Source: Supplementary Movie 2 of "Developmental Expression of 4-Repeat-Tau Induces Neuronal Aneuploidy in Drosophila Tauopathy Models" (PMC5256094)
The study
The authors express human Tau isoforms with three or four microtubule-binding repeats (3R or 4R) in Drosophila, during development or only in adults, and study cell division in neuronal progenitors and the state of adult neurons.

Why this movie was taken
It is part of the live imaging of mitosis in dissected third-instar larval brains. The cells are ganglion mother cells expressing human 2N4R Tau under the panneuronal Elav-Gal4 driver; a wild-type brain was filmed separately. Two markers are present: Jupiter:GFP (microtubules) and Histone:RFP (DNA). The display colours are not stated; in the frames the rounded, nucleus-like signal is green and the fibrous signal is red, so the colours appear swapped (green probably DNA, red probably microtubules). Single panel, confocal microscope. The printed clock runs from 0.00 to 125.07 min over 380 frames, about 20 s per frame. Scale bar (yellow) 5 µm.

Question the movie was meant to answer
How do the microtubules and chromosomes of dividing cells behave over time when 4R-Tau is expressed?

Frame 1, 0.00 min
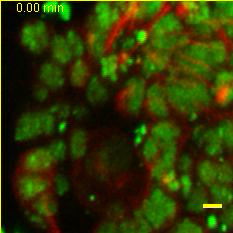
This is the living brain of a third-instar larva, where large neuroblasts divide asymmetrically, renewing themselves and budding off ganglion mother cells (GMCs). Each GMC normally divides once more, giving two neurons or glia. That division needs microtubules to be rebuilt into a bipolar spindle that captures and separates the chromosomes. Tau binds and stabilises microtubules, and excess Tau can also hinder motors in other systems, so the experiment asks whether human 2N4R Tau disturbs this step. Histone:RFP reports chromatin and Jupiter:GFP reports microtubules, apparently with their display colours exchanged.

At the start, most cells look to be in interphase or already postmitotic, with rounded nuclei of diffuse chromatin. Jupiter marks thick parallel bundles running between the crowded cells, probably neurites of young neurons. The very large cell with dilute histone signal and a few faint microtubule patches is probably a neuroblast, and the smaller cells around it would include its GMCs and neurons. In the close-up, one cell carries brighter, lobed chromatin beside a compact microtubule focus, so it may be entering or in mitosis, but no clear bipolar spindle is visible. The small, intensely bright round bodies could be pyknotic nuclei of dying cells, but one frame cannot show what caused them.

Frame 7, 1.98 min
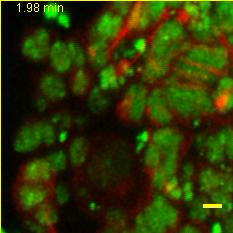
No cell visibly advances through division in these two minutes. The cell with bright, lobed chromatin also carries two or three small, separate chromatin clumps lying along its microtubule focus, present from the first frame, while the main block begins to spread toward them. Discrete clumps about twice as bright as neighbouring interphase chromatin are what condensed chromosomes would look like, so this cell is probably already in mitosis. It has no bipolar spindle, metaphase plate or separating chromatids, which at this stage is not unusual: in the wild-type brain filmed separately, a GMC took several minutes to build its spindle and reach anaphase. A dying nucleus breaking into dense pieces is the main alternative.

The probable neuroblast keeps a large, round, dilute nucleus, which fits interphase. Its faint Jupiter patches fade gradually, perhaps as its microtubules reorganise, but the whole tissue is drifting, so the patches may simply be leaving the focal plane. The thick neurite-like bundles stay intact, as expected for stable microtubules in postmitotic neurons; that stability cannot be credited to Tau. The small, intensely bright bodies also persist, compatible with condensed, dying nuclei rather than chromosomes in transit through mitosis.

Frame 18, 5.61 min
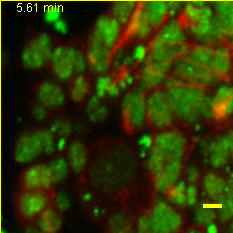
The cell with bright, lobed chromatin now looks more like a cell in early mitosis. Its main Histone block loosens and joins the separate clumps beside it, so the chromatin forms an arc along one side of the microtubule focus, which itself draws out into a short wedge. That arrangement fits prometaphase chromosomes interacting with spindle microtubules. With only one Jupiter focus visible, the spindle could be monopolar, or it could be bipolar with its second pole out of this plane. In fly wing discs and larval neuroblasts, excess human Tau inhibits kinesin-5, the motor that pushes spindle poles apart, and leaves monopolar spindles [PMC4833329], so a monopolar spindle is plausible but not shown here. A fragmenting, dying nucleus also remains possible, and slow tissue drift could expose new clumps.

The probable neuroblast stays in interphase, with a round, dilute nucleus whose outline is now clearer and no condensed chromosomes. The neurite-like bundles persist, and no cell visibly reaches anaphase.

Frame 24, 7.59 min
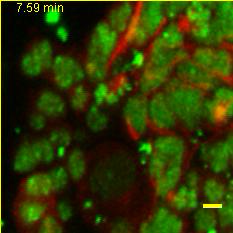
The candidate mitotic cell does not progress: its clumped chromatin keeps the same arc along one side of the Jupiter wedge, with no second pole, metaphase plate or separating chromatids. The clumps at the far end of the arc dim slightly, but the whole tissue is drifting, so this could be a small focus change. Holding this pattern for two minutes fits chromosomes attached to one pole and not yet aligned, a state in which the spindle checkpoint would normally delay anaphase. The time is still too short to call it arrest.

Earlier notes singled out this cell, but at least two others, one near the neurite-like bundles and one beside the neuroblast, also pair a compact Jupiter focus with lumpy chromatin on one side. If they are mitotic, one-sided spindles may recur here, as Tau interference with kinesin-5 would predict. Hidden second poles, or interphase microtubules around centrosomes, remain alternatives. The probable neuroblast stays in interphase.

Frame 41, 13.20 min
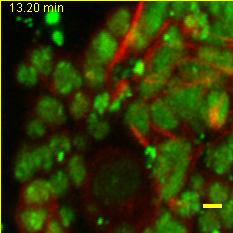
The candidate mitotic cell is still rearranging its chromosomes without aligning them. Its Jupiter wedge lengthens into a clearer rod, while the Histone clumps repeatedly regroup and end as one rounded mass off the rod's end and a smaller row along its side. Moving clumps fit condensed chromosomes being captured and released by spindle microtubules, and argue somewhat against a static dying nucleus. No metaphase plate or anaphase appears after nearly eight minutes in this arrangement. Control fly neural progenitors often complete this stage in about that time, so a checkpoint delay is becoming plausible, but Tau's role cannot be judged without the wild-type movie.

The other one-sided cells vary. The cell beside the neuroblast keeps its focus, while in the cell near the neurite bundles Jupiter becomes more diffuse and overlaps the chromatin. At the far edge, another cell shows Jupiter stretched into a band with chromatin flanking it, possibly a spindle, though drift may expose a new plane. The neuroblast stays in interphase.

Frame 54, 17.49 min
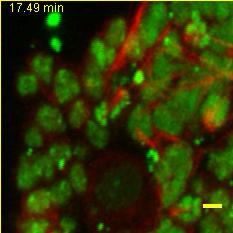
The candidate mitotic cell still fails to build a symmetric spindle, and its chromosomes draw together without aligning across one. The Histone clumps along the Jupiter rod merge into a narrow, nearly continuous bar, while the mass off the rod's end lengthens and becomes more irregular. These two groups could suggest separating chromatids, but the gap between them does not steadily widen and no microtubules span it, so anaphase is unlikely. Unaligned chromosomes around one microtubule array remain the better reading, now for about twelve minutes, which strengthens the case for a checkpoint delay. A spindle tilted out of this plane remains possible.

The cell beside the neuroblast adds support: its Jupiter focus sharpens into a wedge pointing into a curved cluster of chromatin clumps, as in a monopolar prometaphase. In the far-edge cell, Jupiter instead gathers at one end and the flanking chromatin closes up, weakening my earlier suggestion of a spindle. The neuroblast remains in interphase.

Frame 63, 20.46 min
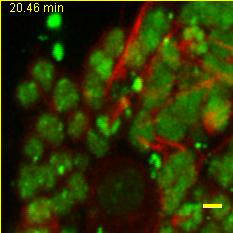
The candidate mitotic cell gathers its chromosomes around one end of its microtubule array instead of aligning them between two poles. The Histone bar alongside the Jupiter rod shortens and joins the neighbouring mass, so the chromatin now cups the rod's tapered tip in a V, while a small clump stays near the broad end. Because the two groups meet instead of parting, anaphase becomes still less likely. If the single pole lies at the broad end, chromokinesins and growing microtubules could be pushing chromosomes outward, as happens in monopolar spindles in other systems, but the pole itself is unmarked. About fifteen minutes without a metaphase plate suggests a delay, though a tilted spindle remains possible.

The cell near the neurite bundles now looks more mitotic: its chromatin resolves into rounded clumps, briefly ringed around Jupiter signal, then with Jupiter mostly to one side. Drift could contribute to that shift. The cell beside the neuroblast keeps its wedge and curved chromatin, and the neuroblast stays in interphase.

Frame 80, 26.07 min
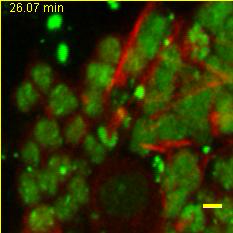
The candidate mitotic cell consolidates its chromosomes without separating them. The two arms of the Histone V fuse into a smooth U, and the Jupiter array facing it changes from a tapered rod into a fan: it is brightest and narrowest at the far end, where the small clump stays, and grows wider and fainter toward the U. A fan of microtubules from one bright focus, with most chromosomes held at its outer edge, fits a monopolar spindle better than before, and places the probable pole at the bright end. The small clump would then be one or more chromosomes left near that pole. The distance from focus to U stays roughly constant, so the array is not elongating as an anaphase spindle would. A tilted bipolar spindle could also look curved in this plane. About twenty minutes with condensed, unsegregated chromosomes makes checkpoint delay more likely; Tau's part cannot be judged from this cell alone.

The cell near the neurite bundles arranges its clumps into a more open, lasting rosette, with Jupiter to one side. That could be chromosomes around a pole seen end-on, or a fragmenting nucleus. The cell beside the neuroblast keeps its wedge and curved chromatin, and the neuroblast remains in interphase.

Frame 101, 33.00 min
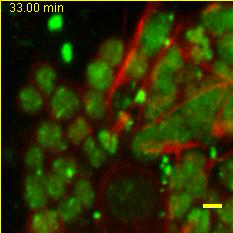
The candidate mitotic cell draws its chromosomes closer together at the outer edge of its microtubule fan, still without separating them. The Histone U narrows to a V near 30 minutes, and by 33 minutes the space between its arms is largely filled, so the chromosomes form one thick, wedge-shaped mass. The Jupiter array still runs from its bright focus up to this mass, and the chromatin is as bright against neighbouring nuclei as it was ten minutes earlier. Both points argue that the cell remains in mitosis; a nucleus reforming after slippage would be expected to dim and smooth. Chromosomes crowding together at one distance from a single pole fits a sustained monopolar prometaphase, although a slightly different view of a tilted cup could look the same. The small clump stays beside the focus.

The cell near the neurite bundles loses its open rosette as the clumps gather into broader lobes, which could mean an irregular nucleus reforming or a dying one. The cell beside the neuroblast with the Jupiter wedge keeps its curved chromatin. A separate, very bright body at the neuroblast's border spreads into a chain of beads without any microtubule focus, more like a fragmenting dead nucleus. The neurite-like bundles persist, and the neuroblast remains in interphase.

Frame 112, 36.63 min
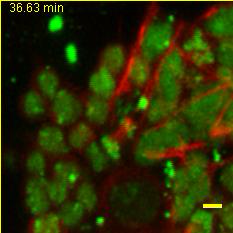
The candidate mitotic cell keeps its chromosomes condensed and packed at the end of the microtubule array. The filled Histone wedge closes into a solid oval at about 34 minutes, then becomes lumpy again and ends as an uneven, elongated bar facing the Jupiter fan, which reaches close to it throughout. The chromatin does not dim relative to neighbouring nuclei, so nothing suggests that a nucleus is reforming. The bar superficially resembles a metaphase plate, but microtubules are visible on only one side of it. The small clump stays beside the bright Jupiter focus at the opposite end, with faint chromatin now on the focus's other side as well, and the two groups move no farther apart, so there is still no sign of anaphase. More than thirty minutes without segregation fits prolonged prometaphase, probably held by the spindle checkpoint, although a misshapen bipolar spindle seen obliquely remains possible.

The cell near the neurite bundles keeps its chromatin in separate lobes rather than restoring a smooth nucleus, so neither exit nor death is settled. The neuroblast remains in interphase, and the neurite-like bundles persist as the tissue drifts.

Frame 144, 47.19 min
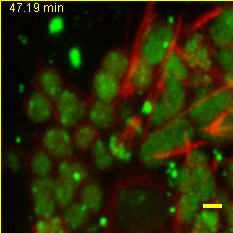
The candidate mitotic cell now looks more convincingly like a monopolar prometaphase, with its chromosomes arranged at the outer edge of one microtubule fan. Its Histone cluster opens into a V, then a U, and from about 43 minutes holds as a wide, lumpy crescent. The Jupiter array reaches toward that crescent from a bright focus at the opposite end, which is the probable pole. Chromosomes are held away from it, perhaps by chromokinesins and growing plus ends. The small chromatin clumps still hug that focus, and the pole-to-crescent distance barely changes, so anaphase remains unlikely. About forty-five minutes without segregation strongly suggests delay, though a hidden second pole leaves Tau's role open.

The cell near the neurite bundles loses sharp lobes and dims, compatible with decondensation but also with drift out of focus. The neuroblast remains in interphase.

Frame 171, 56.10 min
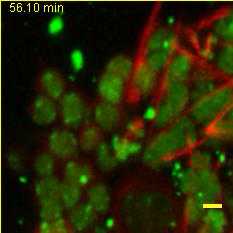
The candidate mitotic cell still holds its chromosomes away from the probable pole, but loses their ordered arrangement. Its Histone crescent keeps its shape until about 51 minutes, then thickens into an irregular cluster with projecting arms. The Jupiter fan shortens modestly, and its signal mixes with the chromatin, while the bright focus and the small clump beside it stay put. This fits chromosomes losing and regaining attachment on an unstable, probably monopolar array; the arms could be chromosomes pushed outward or pulled toward a pole outside this plane. The groups do not separate, so about fifty minutes without visible anaphase supports a prolonged delay. Chromatin this condensed argues against completed slippage, although a tilted array or early cell death remains possible.

The lobed cell near the neurite bundles disappears as new Jupiter bundles come into view at its site. A focal shift explains this best, so its earlier dimming is weak evidence for decondensation. The neuroblast stays in interphase.

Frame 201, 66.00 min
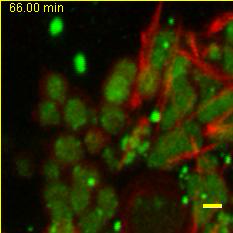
The candidate mitotic cell now extends its microtubule array through and beyond its chromosomes, which suggests late, incomplete bipolar spindle assembly. From about 59 minutes a faint Jupiter streak appears on the far side of the Histone cluster, and by 64 minutes it is a thin, tapering line roughly in line with the original bright focus. The irregular cluster meanwhile opens into clumps on both sides of this axis, as prometaphase chromosomes do around a spindle. This weakens my monopolar reading: a second, weaker pole may have formed or come into focus. The array is long for a GMC, so the streak could instead be a neighbour's process exposed by drift.

Chromosomes still form no metaphase plate and do not separate into two sets, so about an hour without visible anaphase keeps checkpoint delay the leading explanation. Slow pole separation would fit Tau hindering kinesin-5, but this is a guess without the control. The neuroblast remains in interphase.

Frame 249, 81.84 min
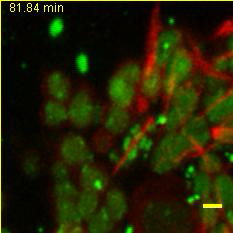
The candidate mitotic cell lengthens its microtubules into one thin, straight rod that passes through its chromosomes, but still does not separate them. The tapering Jupiter streak becomes sharper and continuous with the original bright focus from about 71 minutes, and the whole array grows from roughly 15 to 17-18 µm, about three times the length of wild-type GMC spindles in the separate control movie. The Histone clumps stay condensed and flank the middle of the rod on both sides, without lining up across it or moving toward its ends, so this is not anaphase elongation.

The rod starts at the old pole and is centred on the chromosomes, which favours a spindle that has become bipolar late over a neighbour's neurite exposed by drift. Its poles would then be far apart, but its microtubules are bundled into a strand only 1-2 µm wide instead of a broad spindle around the chromosomes. Human Tau can bundle microtubules in other cells [PMC4833329], so bundling may leave few microtubules free to capture and align chromosomes; this is a guess. After about 80 minutes in a mitotic state, checkpoint delay remains the leading explanation, and persistent condensation argues against slippage.

The neuroblast, now partly out of view, remains in interphase, which is still within a normal cell cycle.

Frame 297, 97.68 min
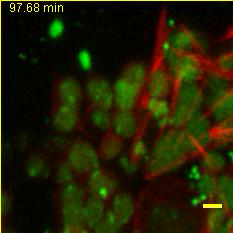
The candidate mitotic cell finally divides its chromosomes, after at least 90 minutes in mitosis, and does so out of step. The Histone clumps stay around the middle of the Jupiter rod until about 90 minutes. By 92 minutes one group has moved toward the newer pole and part of the rest has reached the original pole, but another cluster stays stranded between them. It joins the original-pole group only at about 94 minutes, two to three minutes late. Such lagging chromosomes suggest faulty or missing attachments when anaphase began, either because the checkpoint was satisfied despite them or because the cell escaped it.

From about 93.5 minutes the rod bows, and by 95 its far end hooks around the newer group, probably because a spindle nearly 19 µm long meets the limits of a small cell. By 96 minutes two masses lie about 11-12 µm apart, joined by microtubules like a central spindle. The mass at the original pole covers roughly three times the area of the other, so unequal inheritance, and hence aneuploidy, is likely, though one optical plane cannot count chromosomes. The very bright dense body next to that pole is not part of the division: it was outside the cell from the start and fades in place as the chromosomes move past it, probably leaving the plane.

The late division shows that the rod was a working, if abnormal, bipolar spindle. Tau delaying its assembly fits. The neuroblast remains in interphase.

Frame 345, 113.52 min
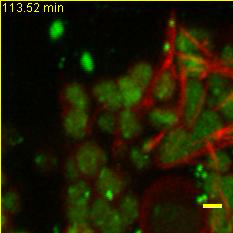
The candidate mitotic cell is exiting mitosis with very unequal nuclei, and some chromatin moves late from the smaller side to the larger. The larger Histone group, near the original pole, rounds up by about 100 min and then spreads into a smoother, flattened nucleus by 111 to 114 min, as expected when chromosomes decondense inside a new envelope. The smaller group instead stretches along the microtubule bundle and splits at about 103 min. One piece stays at the bundle's far end, while the other moves along the bundle, reaches the larger nucleus by about 108 min and can no longer be told apart from it soon afterwards. This could be a lagging chromosome or trapped chromatin bridge drawn back to the larger daughter. The remaining spot is only about 2 µm across beside a nucleus of roughly 5 µm, so inheritance becomes even more unequal, although part of the small nucleus could lie outside this plane.

The Jupiter bundle spans both groups until about 103 min, then fades near the larger nucleus and leaves a bright rod of roughly 6-8 µm that keeps the small spot on it. It is probably a compacted central-spindle remnant; wild-type GMCs also leave a short rod between daughters, which shrank from about 4 to 3 µm within a few minutes. Tau could help stabilise the longer one here, but this is a guess. Without a membrane marker, completed cytokinesis is not established. The neuroblast remains in interphase.

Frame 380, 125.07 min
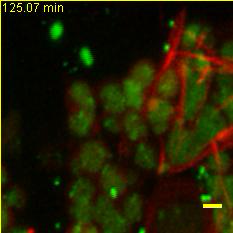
The larger daughter nucleus completes its return to an interphase form, while its sister stays tiny. The larger nucleus, flattened at 114 min, swells and rounds by about 121 min into a dimmer, more even body roughly 6 µm across, as expected when chromatin decondenses and nuclear import expands the envelope. The small Histone spot, just under 2 µm wide, stays attached to the Jupiter rod and can still be followed at its far end, near the neuroblast border, to the last frame. It neither grows nor smooths, so unequal inheritance remains the best reading; a micronucleus-like remnant, or a sister mostly outside this plane, would both look like this. The rounder nucleus next to it is not the sister, because it was already there before anaphase.

The rod swings steeper, lengthens to about 10 µm by 119 min and then shortens and fades from the end near the larger nucleus. It can be followed back to the telophase bundle, which favours a persistent central-spindle remnant over a neurite, though its growth is unexpected and drift may have exposed more of it. The Jupiter knob that overlaps the larger nucleus after 122 min is the end of a neurite-like bundle seen there throughout, not a new centrosome.

This one 4R-Tau-expressing cell thus divides after a long delay, out of step and unequally; one cell cannot prove that Tau is the cause. The neuroblast never visibly enters mitosis.

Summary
Ganglion mother cells (GMCs) normally divide once, using a bipolar microtubule spindle to share chromosomes between two daughters. Here one GMC expressing human 2N4R Tau is already in mitosis at the start, with condensed chromosomes beside a one-sided Jupiter array. Until about 56 min its Histone-marked chromosomes shift between clumps, V, U and crescent shapes at the outer edge of a microtubule fan, without forming a two-sided metaphase, probably while the spindle checkpoint delays anaphase. From 57 to 90 min the array extends through the chromosomes as a thin rod of up to about 18-19 µm. The chromatin parts from 90 min, but one cluster lags and joins the original-pole group only at about 94 min. The spindle bows, and two masses of very different size lie about 11-12 µm apart by 96 min. Between 103 and 109 min a piece of the smaller mass moves along the microtubule bundle into the larger nucleus. By 121 min the larger nucleus is round and decondensed, about 6 µm wide, while the other Histone mass is a spot of about 2 µm. The neuroblast keeps a large interphase nucleus, although it drifts partly out of view, and neurite-like microtubule bundles persist among neighbouring cells.

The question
In this 4R-Tau-expressing cell, microtubules form a fan from one focus while condensed chromosomes rearrange without aligning (13.20, 33.00 and 47.19 min). The array then lengthens into a thin bundle (66.00-81.84 min), and chromosomes separate unequally and out of step only after at least 90 minutes (90-98 min). In the wild-type movie, GMC spindles are about 5 µm long and bipolar, a cell goes from separated centrosomes to anaphase in about ten minutes, and the published description reports two equal DNA masses. The present movie's published description likewise reports a monopolar spindle, hypercondensed chromosomes, a cell already in mitosis at the start, and asynchronous, unequal segregation. In a separate Tau movie with marked centrosomes, the two centrosomes move apart, come together and part again, so the one-sided array here could be a collapsed spindle that later reopened. Excess Tau inhibiting kinesin-5 would fit, since it does so in fly wing discs and excess Tau leaves fly neuroblasts with monopolar spindles [PMC4833329]. Nothing here measures that motor, a second pole could have been out of the plane, and in another Tau movie one cell is described as dividing normally, so the effect varies between cells.

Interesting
1. The cell shares its chromatin unequally: the original-pole mass covers about three times the area of the other at 96 min, then gains another piece, and the small spot persists to the end. This could mean aneuploidy after faulty attachment. Confidence is moderate, because a single plane may miss part of the small nucleus. Full-volume imaging with centromere markers or chromosome FISH would test it.

2. Other cells pair a Jupiter focus with lumpy chromatin on one side. The one beside the neuroblast keeps a curved chromosome-like cluster around a wedge from about 17 to 47 min before drifting to the edge, and the one near the neurite bundles forms a rosette. Another Tau movie shows a similar, larger chromosome ring around Jupiter lasting at least 25 min, so a recurrent one-sided spindle is plausible. Confidence is low to moderate, as neither visibly divides; the beaded, very bright body at the neuroblast border is a different structure, probably a dead nucleus. Centrosome, phospho-histone H3 and caspase markers would separate these states.

3. The neuroblast never visibly enters mitosis in 125 min. It could be between divisions, slowed by the culture, or delayed by Tau. Confidence in interphase is moderate to high, but low in any delay. Longer imaging of many Tau and control neuroblasts with a cell-cycle reporter would decide.

